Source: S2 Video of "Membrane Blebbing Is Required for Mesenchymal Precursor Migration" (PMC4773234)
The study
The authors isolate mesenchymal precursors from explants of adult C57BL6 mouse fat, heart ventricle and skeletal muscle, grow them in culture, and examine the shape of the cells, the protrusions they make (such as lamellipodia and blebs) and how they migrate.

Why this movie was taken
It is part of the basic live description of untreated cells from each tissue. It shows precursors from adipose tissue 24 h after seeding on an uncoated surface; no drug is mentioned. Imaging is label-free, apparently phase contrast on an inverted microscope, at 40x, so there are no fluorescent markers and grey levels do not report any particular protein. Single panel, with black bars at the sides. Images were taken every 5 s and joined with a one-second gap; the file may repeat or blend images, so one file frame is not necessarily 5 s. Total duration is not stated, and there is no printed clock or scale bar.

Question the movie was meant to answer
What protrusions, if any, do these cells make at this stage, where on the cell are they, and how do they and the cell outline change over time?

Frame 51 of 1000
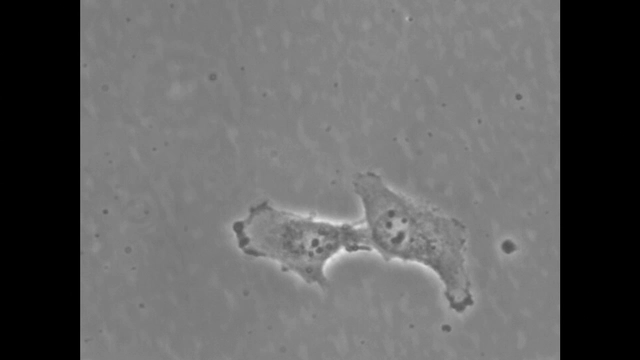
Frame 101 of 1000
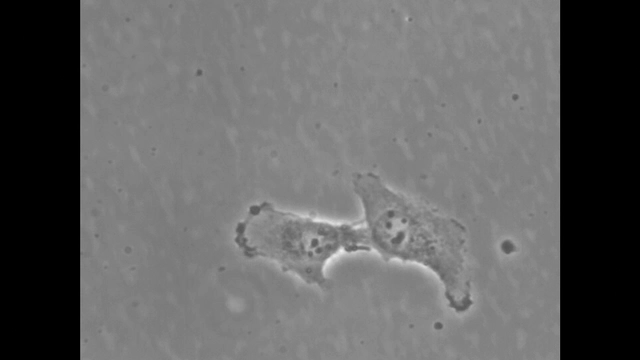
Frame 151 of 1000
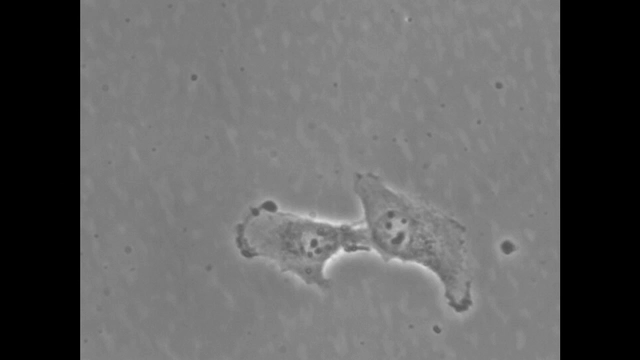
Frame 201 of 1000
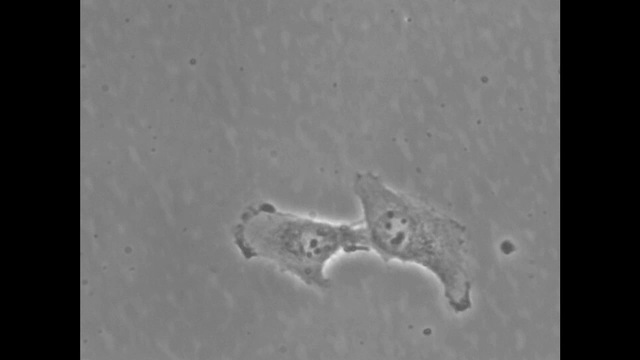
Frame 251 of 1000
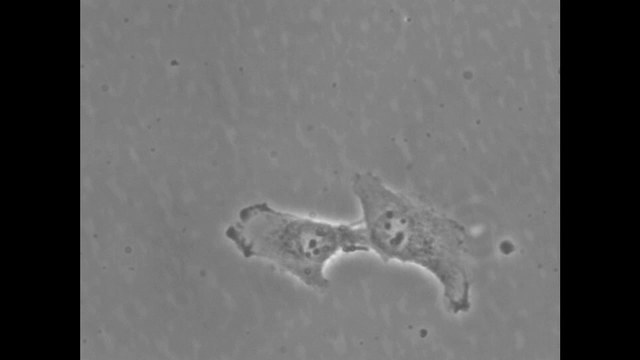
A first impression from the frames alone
A spread, adherent precursor blebs repeatedly from the front of a flat fan without gaining ground. Smooth round knobs appear within one image step, probably about 5 s, and flatten 15 to 25 s after appearing, at least ten times. They sit on the rim of a flat, organelle-poor fan where a steady lamellipodium would be expected. Blebs in adherent cells are often linked to rounding, division or confinement, yet this cell stays spread with an interphase-like nucleus. Bleb and lamellipodium machinery may share one edge, but pressure and cortex are not visible.

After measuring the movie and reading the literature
Blebs on a spread cell's leading fan
One flattened fat-derived precursor cell repeatedly forms and loses small round bulges along the rim of its front fan over about three minutes, which is what the authors themselves report for this movie.

A spread, adherent cell is expected to push its front with a flat actin sheet. Here the left cell's fan carries round, dark knobs along its rim. I asked whether they are real, how fast they come and go, and whether the authors already say so.

Two parts of the finding do not hold as written. The first reader reported knobs popping up within one step at least ten times. Of 13 knob tracks lying wholly inside the movie, only 4 darken abruptly, and 3 of those fall on illumination resets where the step may be longer than 5 s. The test is conservative: it misses a clear new knob at image 13. Second, 'without gaining ground' rests on one cell and about 200 s. The rim ends slightly further out, by an amount similar to its scatter, so neither advance nor failure is shown.

What does hold is the knobs. The file contains about 40 distinct images, each held for about 25 frames. A blob detector finds 127 knobs in the fan, in 40 of 40 images, and none on four control edges, with a second group at the neighbour's tip. At a looser threshold two controls fill with weak detections. Complete tracks last a median of 4-5 images, about 20-25 s nominal, across thresholds 0.24-0.36; 11 of 13 tested fade, although fading is partly how a track ends. The cell body stays still relative to surface dust.

The best reading is polarised blebs on a lamellipodial fan, mixed with ruffle-like rim. Mostly gradual onsets, a continuous dark rim and inward prongs at images 9-15 argue for some ruffling. Whether a knob starts without actin cannot be seen in phase contrast. Similar knobs appear in all five other movies by eye, most clearly in muscle cells at 24 h, and all around the rounded 6 h cardiac cell.

The source paper makes this its main point. It describes lamellipodia combined with blebs at the leading edge, cites this video, and reports about 40% of adipose cells blebbing. Figs 5 and 6 show blebs on lamellipodia, Fig 2 their F-actin, pERM and RhoA, and Fig 3 their loss on collagen and Matrigel. Blebbistatin at 24 h significantly reduced blebbing only in muscle cells, so myosin dependence of the adipose knobs at this stage is unproven. Similar short-lived edge knobs are described in untreated epithelial cells.

An ordered lateral sequence of knobs was tested and not found. The finding is ordinary and already in print; only a rough lifetime and a timing caution are added.

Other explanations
1) Ruffles or a non-persistent lamellipodium folding at the rim: 0.3 as the main cause. For: 9 of 13 gradual onsets, continuous dark rim and inward prongs; PMC4072770 describes in ~20% of untreated MCF10A cells a phase-dense band that gives no persistent protrusion and travels as a wave. Against: isolated smooth spheres outside the rim at images 4, 7, 16, 28; no lateral wave found here (1 of 12 lag/distance tests p=0.03, the rest 0.2 or more).
2) Acquisition or display artefact: 0.02 for the knobs. Held frames, codec keyframes and ~6 px drift are real and illumination resets do contaminate onset timing, but knobs persist across distinct images and stay localised.
3) Dying cell: 0.02. Nucleus, nucleoli and spread shape stay stable.
4) Stuck debris: 0.01. Debris drifts past; knobs fade into the rim.

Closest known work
PMC4773234 (opened; source, nearest): same movie and same claim. Left as new: only an approximate knob lifetime (~20-25 s nominal) and a caution on onset timing, in one cell.
PMC4072770 (opened, passages around 'bleb'): short-lived (<2 min) phase-dense bleb-like protrusions in 10% of untreated MCF10A cells, and non-persistent lamellipodia in ~20%; epithelial, knobs under 1 um, cortical actin likewise undetermined.
PMC2581916 (opened, passages): blebs, protrusion and contraction as alternating edge behaviours of spreading fibroblasts, blebs blocked by Rho-kinase inhibition; during early spreading rather than at 24 h.
PMC4255193 (not opened; abstract): human mesenchymal stem cells have weak membrane-cortex attachment and bleb readily.
PMC3989058 (not opened; abstract): review of blebs in migration.

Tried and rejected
Onset abruptness: 4 of 13, 3 at resets, against the first reader. Lateral sequence: negative. Threshold sweep: tracks stable at 0.24-0.36, controls not clean at 0.20 and only nearly clean at 0.24. Gap test by particle motion: inconclusive. First drift estimate was pinned in x by the black bars, replaced by dust tracking. First control boxes wrong ('arch' caught a fixed dark strand, tip box missed the cell), corrected. S3 counting run timed out without output. Literature searches gave no reason to raise novelty.

